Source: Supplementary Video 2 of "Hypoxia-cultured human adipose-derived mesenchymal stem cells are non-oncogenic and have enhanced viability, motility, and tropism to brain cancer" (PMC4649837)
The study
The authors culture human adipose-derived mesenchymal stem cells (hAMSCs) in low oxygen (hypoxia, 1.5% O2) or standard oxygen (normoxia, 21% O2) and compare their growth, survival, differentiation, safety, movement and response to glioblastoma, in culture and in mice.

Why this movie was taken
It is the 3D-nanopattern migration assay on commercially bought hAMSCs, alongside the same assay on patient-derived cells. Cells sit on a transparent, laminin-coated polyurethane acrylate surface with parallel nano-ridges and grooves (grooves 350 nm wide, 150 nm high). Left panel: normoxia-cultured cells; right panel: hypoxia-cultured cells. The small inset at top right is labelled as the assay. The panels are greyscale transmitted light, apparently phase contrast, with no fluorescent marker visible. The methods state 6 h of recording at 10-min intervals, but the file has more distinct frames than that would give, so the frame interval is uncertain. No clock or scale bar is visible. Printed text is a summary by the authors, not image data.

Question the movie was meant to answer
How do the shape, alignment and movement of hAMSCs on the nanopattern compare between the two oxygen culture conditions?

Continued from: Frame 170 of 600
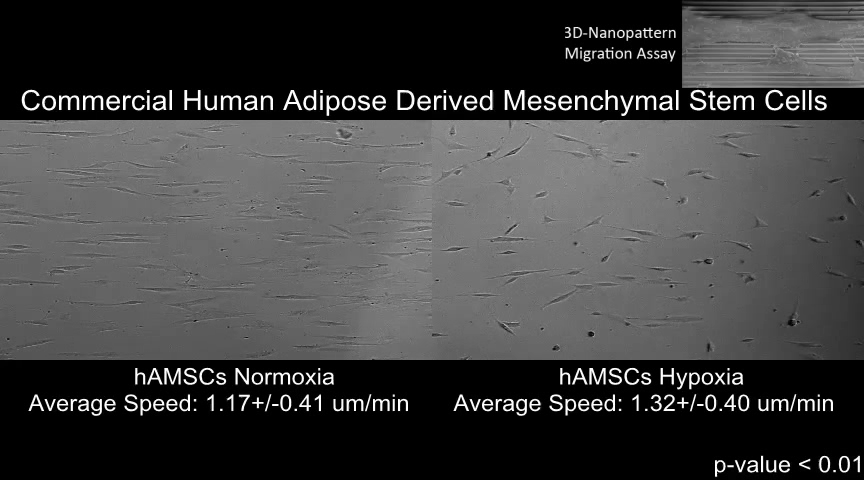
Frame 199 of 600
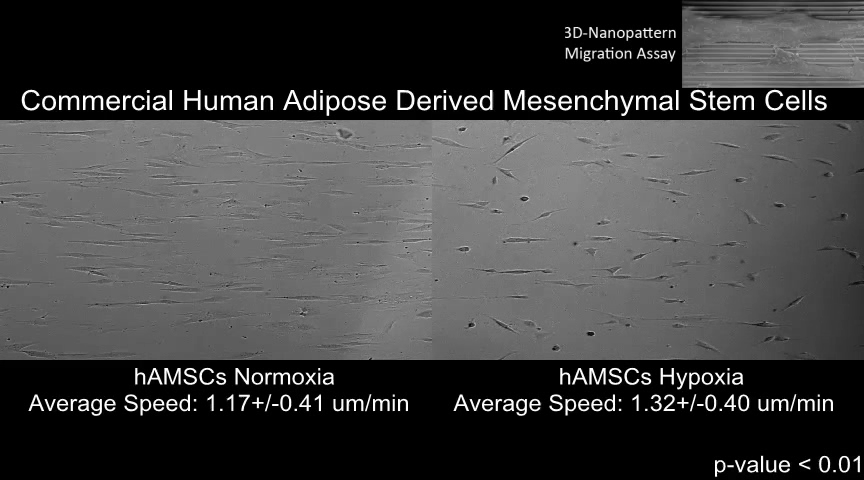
The hypoxia-cultured cells are replaying their second cycling phase, so no new divisions should be counted. Right of centre, the rounded cell cleaves beside its trailing tail, and both daughters extend along the ridge. The upper-middle spindle rounds in place, cleaves and becomes two small spindles near the ridge axis. If images are 10 min apart, its rounding to cleavage takes about 20 min. The daughters may realign fast because they rebuild integrin adhesions on the same ridges.

Other cells round with less certain outcomes. The left-edge spindle rounds, pinches into two lobes, then loses the constriction and starts to elongate as one outline, so cytokinesis may have failed or sisters may overlap in line. Its neighbour near the bottom left slides right and rounds, with no daughters yet, whereas the upper-left cell, which divides later, shortens gradually first.

The branched shape at the upper left opens into an upright and an oblique cell, supporting contact between two cells. The lower oblique cell again crosses the ridges diagonally, shortening before it flattens, while a central spindle stays stretched along them. Normoxia-cultured cells mostly keep sliding on-axis; one in the lower right rounds and spreads again as a broad, pale shape, which may or may not be a division.

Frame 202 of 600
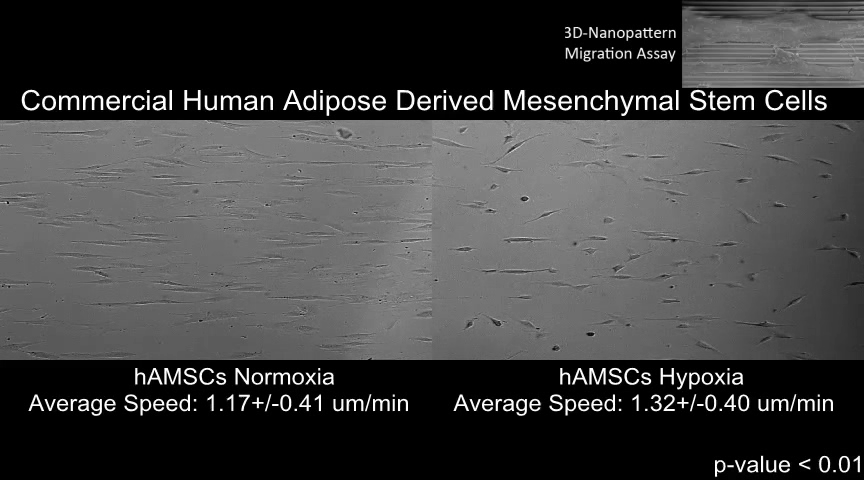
The hypoxia-cultured cells replay one crawling step, which shows how a cell can elongate after an unresolved cleavage. At the left edge of their field, the cell that had pinched into two lobes now draws out into a single spindle along the ridges. It has probably relaxed its cortex and rebuilt adhesions on laminin, but whether it holds two nuclei after failed cytokinesis or is two sisters lying in line cannot be told without a nuclear marker. The upper-left cell known to divide later stays round and still.

Near the centre, the oblique spindle slides toward its compact neighbour until their ends nearly touch. This precedes the turn across the pattern described in the first pass, so contact remains a plausible trigger for its repolarisation. At lower right, two closely apposed compact cells lengthen and separate slightly; they had approached as separate cells, so they are neighbours that met rather than new daughters.

Normoxia-cultured spindles remain long and shift only slightly along the axis.

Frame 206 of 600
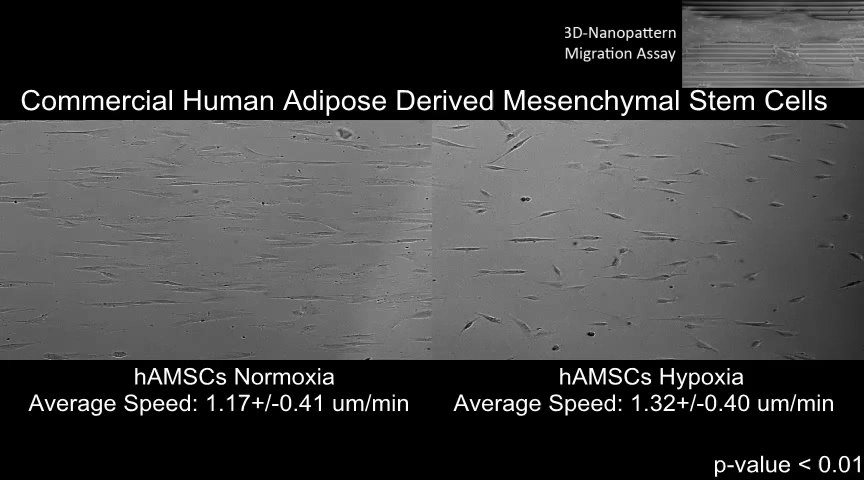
The hypoxia-cultured cells replay the cleavage of the upper-left mitotic cell, which stays round through one step and is two touching dark bodies by the next. Cytokinesis therefore fits within about one imaging interval, after a rounded phase of about three, probably as an actomyosin ring pinches the cell before either daughter regrips laminin.

In the centre, the oblique spindle now contracts beside its compact neighbour, directly after their ends approached. Both bodies then reshape without an aligned front, the lower one turning steeply across the ridges. That order supports contact-triggered retraction and repolarisation, although crowding or chance could look the same. Nearby, a small cell at the end of a long spindle separates from it and stands upright, while a pale triangular cell just above narrows into a spindle closer to the axis. Guidance is therefore lost and regained side by side.

At the bottom left, two cells stretch obliquely toward each other. One arrived from the left edge as an aligned spindle and the other is a long-standing oblique cell, so they are not sisters and contact has probably pulled the first off its axis. Normoxia-cultured spindles shift slightly along the axis and stay long.

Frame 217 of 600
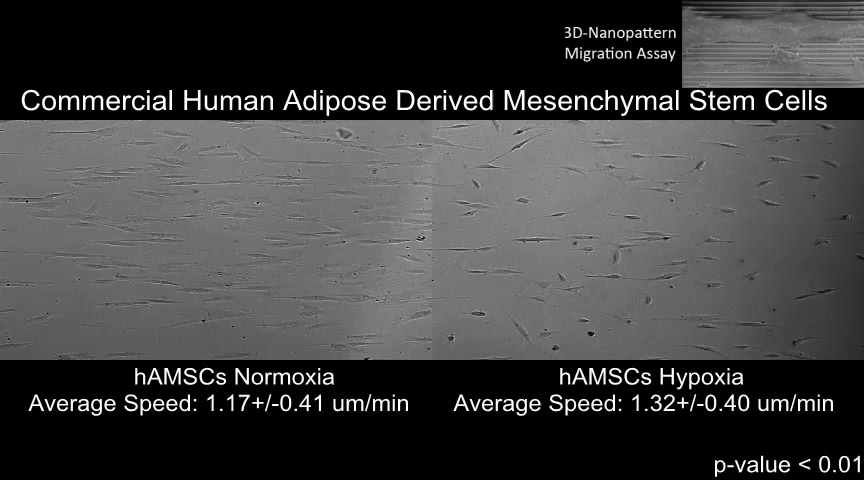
The hypoxia-cultured cells are replaying the last steps of the pass, and these show that alignment can be lost in more than one way. In the upper right, an aligned cell broadens into a triangle, then narrows into an oblique shape, so a second front probably outcompeted the one along the ridge. Below centre, a short aligned cell draws in its ends, becomes triangular and stands upright with no neighbour touching it. Contact may explain the nearby curved cell, but is apparently not required for such turns.

Cells also meet without repelling. At the lower right, a dark spindle slides inward from the edge until it joins a neighbour end to end, and the pair stays as an oblique chain, perhaps held by cell–cell adhesion.

The upper-left daughters flatten in place. The two stretched cells at the bottom left have given way to compact bodies, probably by retraction. Most normoxia-cultured spindles stay aligned, but one in the upper right contracts into a compact, dark body, and another dark body newly seen at their right edge could be a rounded cell or floating material.

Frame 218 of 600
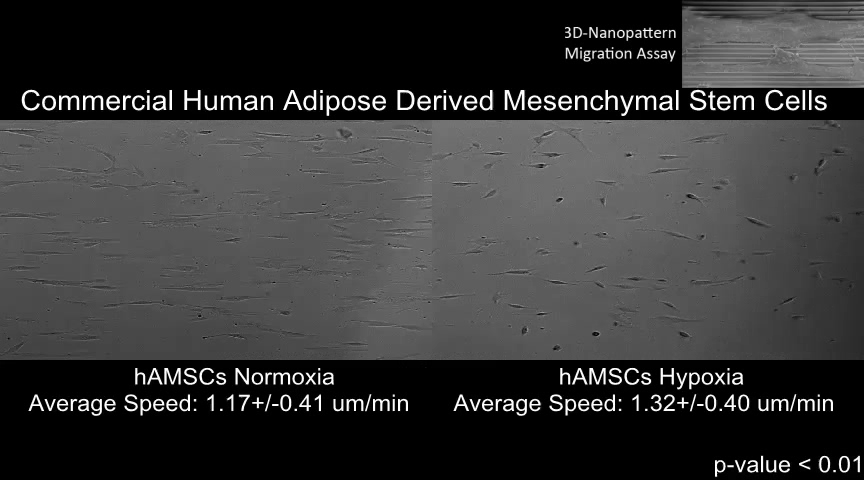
The cells have not rearranged themselves here. Both populations return at once to their opening positions, with the arched process back at the top of the hypoxia field and the curved process back at upper left among the normoxia cells, so a second pass ends and a third begins. The pass lasts 108 frames, or 36 images each held for three, which strengthens the match to 6 h at 10-min intervals.

Set against this start, the normoxia-cultured cells end still long and parallel: about 96% of the detected elongated cells lie within 20° of the axis both early and late, so their guidance was already established and mainly maintained. In the hypoxia group that share rises only from about 75% to 82%, as short, compact bodies give way in part to drawn-out spindles. They were probably still spreading and re-spreading after division while they crawled.

At the printed speeds, a cell would cover roughly 400–500 µm of path in 6 h, but reversals along the ridges would make its net displacement smaller, so start and end positions cannot rank the groups.

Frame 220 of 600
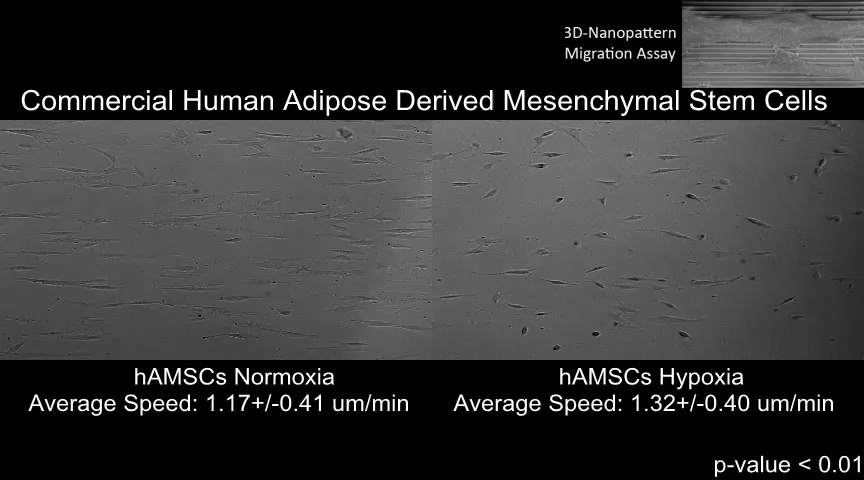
Neither population has moved or changed shape. Every normoxia-cultured spindle and every compact, oblique or rounded hypoxia-cultured cell keeps its opening position and outline, down to the thin trailing processes. The same recorded image is most likely still being held at the start of this third replay, so the stillness says nothing about pausing, adhesion strength or viability in either group.

The printed speeds also show why ranking the groups by eye is so hard. If images are 10 min apart, an average normoxia-cultured cell would travel about 12 µm per step and a hypoxia-cultured one about 13 µm. That gap is small beside the printed spread of about 0.4 µm/min in each group, so many individual cells probably overlap in speed, and any advantage after hypoxia would be a modest shift in the population average rather than a different mode of crawling.

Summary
These stem cells crawl by pushing out actin-driven fronts, gripping laminin through integrins and retracting their rears with actomyosin. The ridges probably let adhesions last longer along one axis without setting a direction.

The frames viewed contain one recording that restarts at frames 110 and 218, so divisions count once. Each image lasts three frames; if each represents 10 min, one pass of 36 images covers about 6 h. From the start, normoxia-cultured cells are long and parallel, and they slide both ways along the axis. Hypoxia-cultured cells begin sparser and more compact, with several oblique or rounded.

Some hypoxia-cultured cells round by frame 16 (about 40 min). Four clearly cleave, at about frames 20 (1 h), 68 (3 h 40 min), 80 (4 h 20 min) and 98 (5 h 20 min); a fifth pinches at frame 83 but then looks like one long spindle. A normoxia-cultured cell clearly cleaves at frame 53 (2 h 50 min), and another probably divides between frames 24 and 36. Between divisions, cells re-spread, and several hypoxia-cultured cells finish as longer spindles along the ridges, while others turn across them.

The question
The movie answers this partly. Shape and alignment differ clearly. Normoxia-cultured cells stay long, with about 96% of the detected elongated cells within 20° of the axis throughout (frames 1, 38, 199). Hypoxia-cultured cells are shorter, more varied and more often oblique, with that share rising only from about 75% to 82%. Both groups move mainly by crawling along the ridges (frames 4 to 5 show one step), but hypoxia-cultured cells also leave the axis and round up more.

A faster hypoxia group is not evident here: tracked outlines move a similar mean distance per image in the two panels, although faint normoxia-cultured cells are partly missed. The printed averages, 1.32 versus 1.17 µm/min (p < 0.01), come from the authors' measurements, and their spreads overlap. One field per condition, unequal density and division prevent attributing the differences to oxygen.

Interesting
First, both groups divide, with four clear divisions in the hypoxia field and one clear and one probable in the normoxia field. Hypoxia culture may increase cycling, and rounded cells may lower the measured speed. I am confident of the clear divisions but not of a group difference, because the numbers are small and flat normoxia-cultured cells are harder to see. EdU labelling across many density-matched fields, and tracking with mitotic periods removed, would test both.

Second, many daughters re-spread along the ridge axis (frames 30, 60, 75 and 91). In other cells, retraction fibres kept through mitosis guide daughters back into the mother's footprint (PMC7614879), so the ridges may fix orientation across division, or may simply guide each daughter afresh. My confidence in the mechanism is low. Live integrin and paxillin imaging, compared on flat laminin, could separate these. A nuclear marker would also show whether the cell that pinched at frame 83 failed cytokinesis.

Third, some hypoxia-cultured cells turn across the ridges, one after meeting a neighbour (frames 202–206), another without visible contact (frame 217). Contact and spontaneous competing fronts may both override guidance. I am fairly sure of the turns but unsure of their cause. Sparse versus dense plating, cadherin blocking and Rac activity sensors would test this.

